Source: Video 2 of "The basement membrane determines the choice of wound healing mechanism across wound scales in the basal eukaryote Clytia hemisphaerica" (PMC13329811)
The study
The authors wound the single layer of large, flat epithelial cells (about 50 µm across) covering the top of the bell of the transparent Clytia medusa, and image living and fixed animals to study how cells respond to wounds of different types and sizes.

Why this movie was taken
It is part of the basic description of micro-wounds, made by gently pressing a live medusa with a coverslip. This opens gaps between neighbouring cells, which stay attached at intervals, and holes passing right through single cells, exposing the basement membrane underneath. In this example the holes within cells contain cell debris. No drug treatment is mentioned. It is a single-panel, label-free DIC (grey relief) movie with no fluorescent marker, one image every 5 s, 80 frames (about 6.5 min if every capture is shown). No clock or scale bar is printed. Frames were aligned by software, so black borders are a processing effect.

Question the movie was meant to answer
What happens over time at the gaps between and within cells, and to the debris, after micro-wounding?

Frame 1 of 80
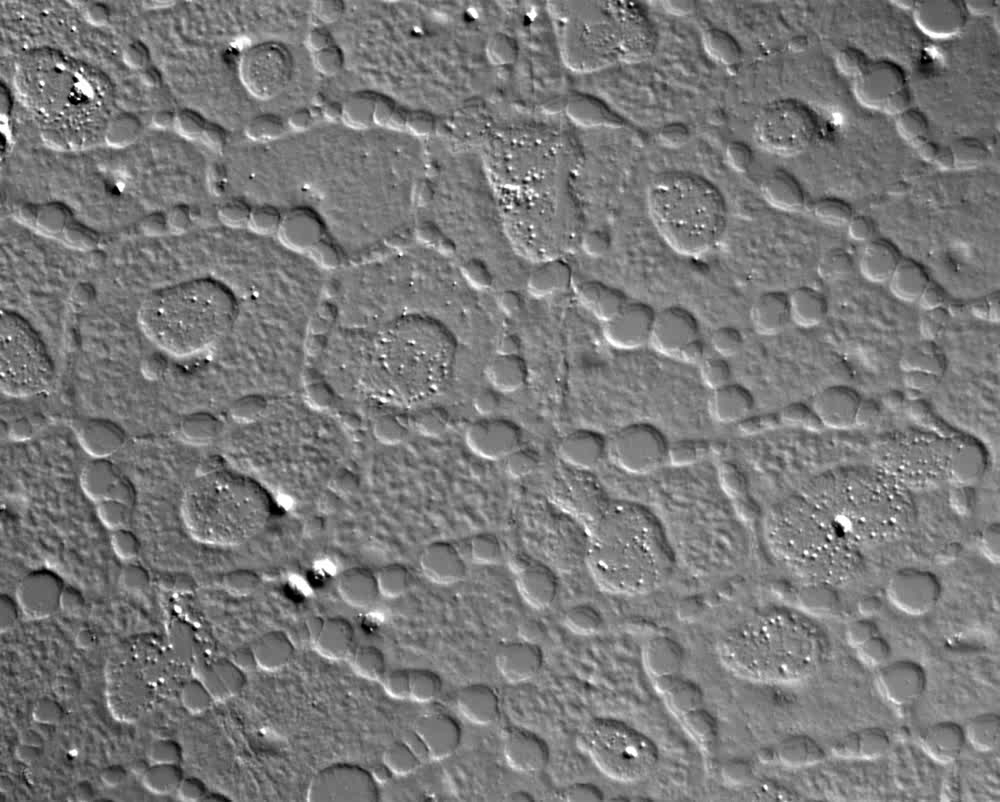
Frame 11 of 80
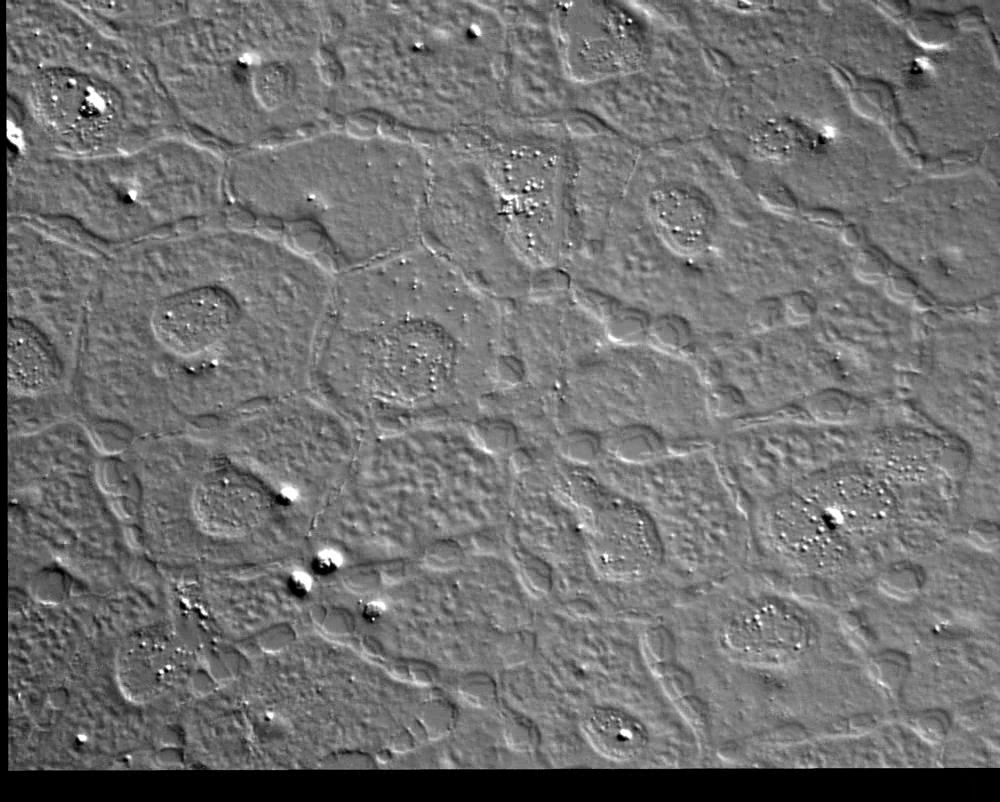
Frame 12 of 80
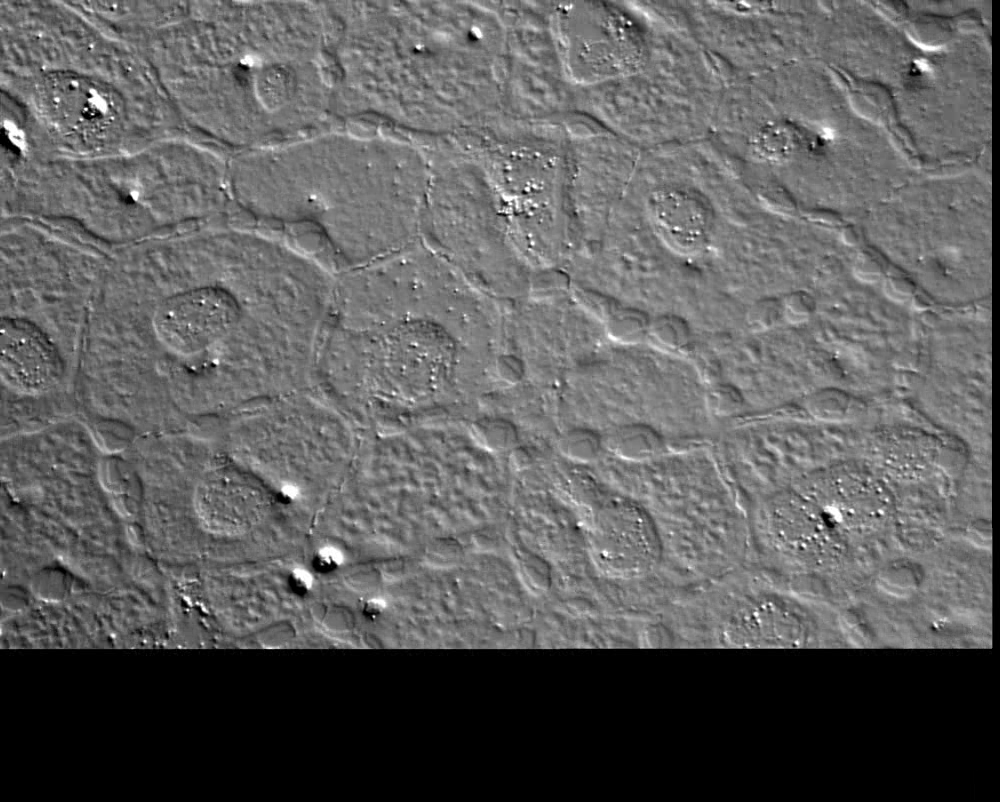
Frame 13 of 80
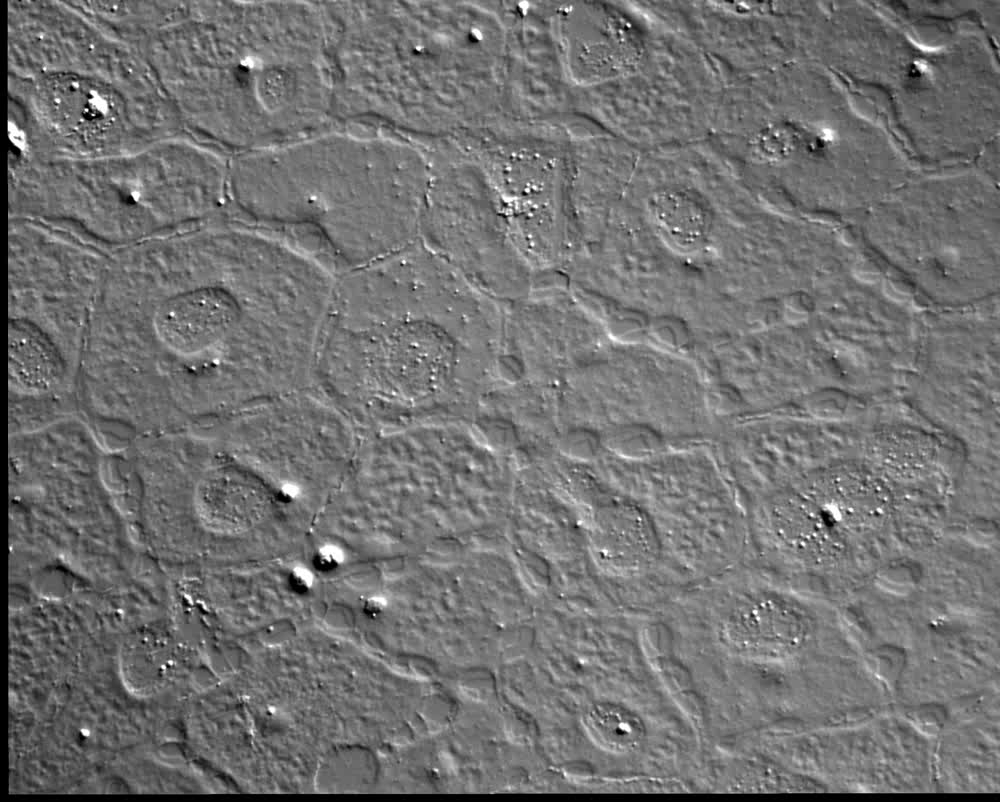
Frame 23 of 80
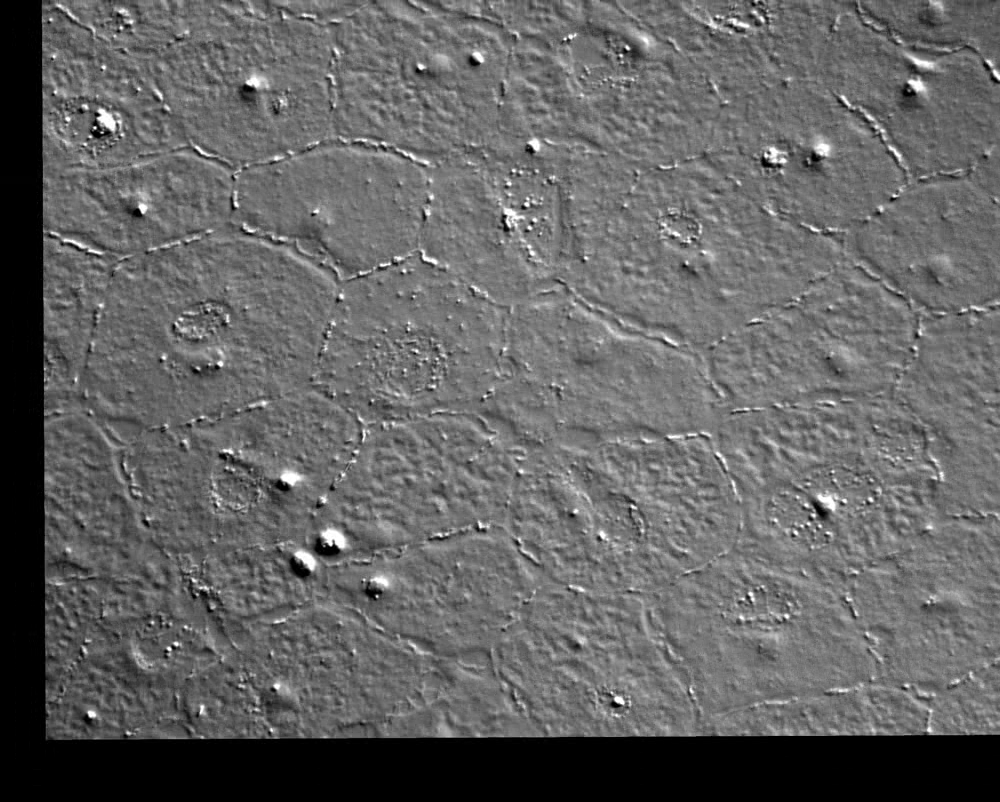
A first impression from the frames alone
One debris-filled hole appears to split into separate openings around a large particle. Seen: a single broad granule field surrounds the large particle in frame 1. By about frames 28-41, granules outline two rings flanking it, and each ring ends as its own clump. The particle's relief between them becomes less prominent as they close. Inference: margins of the same cell may have met at the particle and bridged the hole, so the obstacle changed the topology of closure. The particle could be the cell's expelled nucleus or a large cytoplasmic fragment, either overgrown or held at the bridge. Two holes separated by a strand hidden under debris are also possible.

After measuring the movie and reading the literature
Jellyfish cell hole closes as two rings
In one jellyfish skin cell, a single field of wound debris closed as two separate rings on either side of a bump that is probably the cell's nucleus, but the film cannot show whether one hole split or two adjoining holes were there from the start.

What would settle this, membrane and DNA labels or a z-stack, is not available, and it rests on one event: 1 cell in 1 movie, with none like it noticed in four further movies viewed as frame sheets.

Pressing a Clytia medusa opens holes right through its flat skin cells. One such hole, strewn with granules around a large particle, does close as two. Frame 1 shows a single broad two-lobed granule field. By frames 34-41 there are two rings flanking the particle; by about frames 52-61 each has contracted to its own clump, and the clumps stay apart to frames 77-78. Kymographs on the two sides of the particle converge separately while the line through it stays raised. That part is seen.

Whether one opening was divided is not. In frames 1-3 a faint ridge links the north-west notch to the particle. Compared with the inside of seven other holes it is unusual by median contrast (0.2-2.1% of placements as strong), but when granules on the line are discounted it is ordinary (5-10%), and a link on the south-east side is not resolved. Meanwhile granules in the north-west neck moved to 0.47-0.69 of their starting distance from the particle, against about 0.7-0.85 for several lobe granules, which fits a margin closing in, on top of general contraction. I put two adjoining holes divided by a strand at about 50%, and one hole whose neck closed at about 40%.

The particle is probably the cell's nucleus in place: a smooth bump remains between the clumps, like the bump beside the clump in neighbouring cells, and nuclei are visible by DIC in this tissue. This is inference. That the particle caused the division is untested. One other lobed hole closed its neck as a line without a large particle, ending as one clump with a tail, so a neck can close early unaided. The reported fading of the particle is not established, because its relief is saturated for most of the closure.

The source paper shows this field at start and finish in Figure 1B without marking the event. It already reports fusion of lamellipodia from the same cell, ring contraction and debris extrusion; its Figure S1 and model figure do not address splitting. Stained latrunculin-treated tissue shows thin strands across gaps at 30 s.

Verdict: closure as two rings is confirmed in one cell; splitting by an obstacle cannot be told from closure of two neighbouring holes. Interest is low.

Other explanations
(1) About 40%: one two-lobed opening whose neck closed first, with margins of the same cell meeting at or over the particle. For: neck granules on the north-west side converge to 0.47-0.69, the wedge sharpens by frames 20-26, and fusion of lamellipodia within a cell is reported. Against: the ridge in frames 1-3 by its median measure. A causal role for the particle is a further untested step: one other lobed hole, near (600,560), closed its narrow end as a line and its wide end as a ring with no large particle in the neck (1 hole). That hole ended as one clump with a tail, not two, so it neither proves nor excludes a role for the particle.
(2) About 7%: the rings are only debris patterns in one opening. Against: each ring contracts to its own clump with tissue between.
(3) About 3%: alignment, compression or focus artefact. Against: smooth change over dozens of frames while neighbouring holes give single rings.
An expelled nucleus or cell fragment in place of a nucleus in position is possible but has no direct support.

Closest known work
Nearest: PMC13329811 (opened), the source. Same: self lamellipodia fuse, debris-filled holes in a cell close by ring contraction, obstacles are extruded. What is left as new is only that one granule field in one cell closed as two rings around a bump.
PMC5735930 (opened at passages): Clytia small wounds; margins meet at some points and zipper; nuclei visible by DIC. Differs: gaps between cells.
PMC8185649 (opened at passages): endothelial cells seal transcellular holes. Differs: no debris and, in passages read, no splitting.
PMC5490010 (not opened; abstract): actomyosin cable around transcellular tunnels.
PMC4309897 (not opened; abstract): epithelial closure over non-adherent gaps.

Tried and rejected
First ridge test: null included rims and was not decisive. Second: sampling circles were off-centre, so superseded. Third, inside 7 holes: the north-west ridge stands out by median but not by the granule-resistant measure; the south-east link does not stand out. None is counted as proof of a strand. Segment-wise ridge contrast was too noisy to date bridging, and particle relief is saturated and contaminated. Granule tracks cannot separate an advancing margin from whole-tissue contraction. Searches in checks gave no closer match.

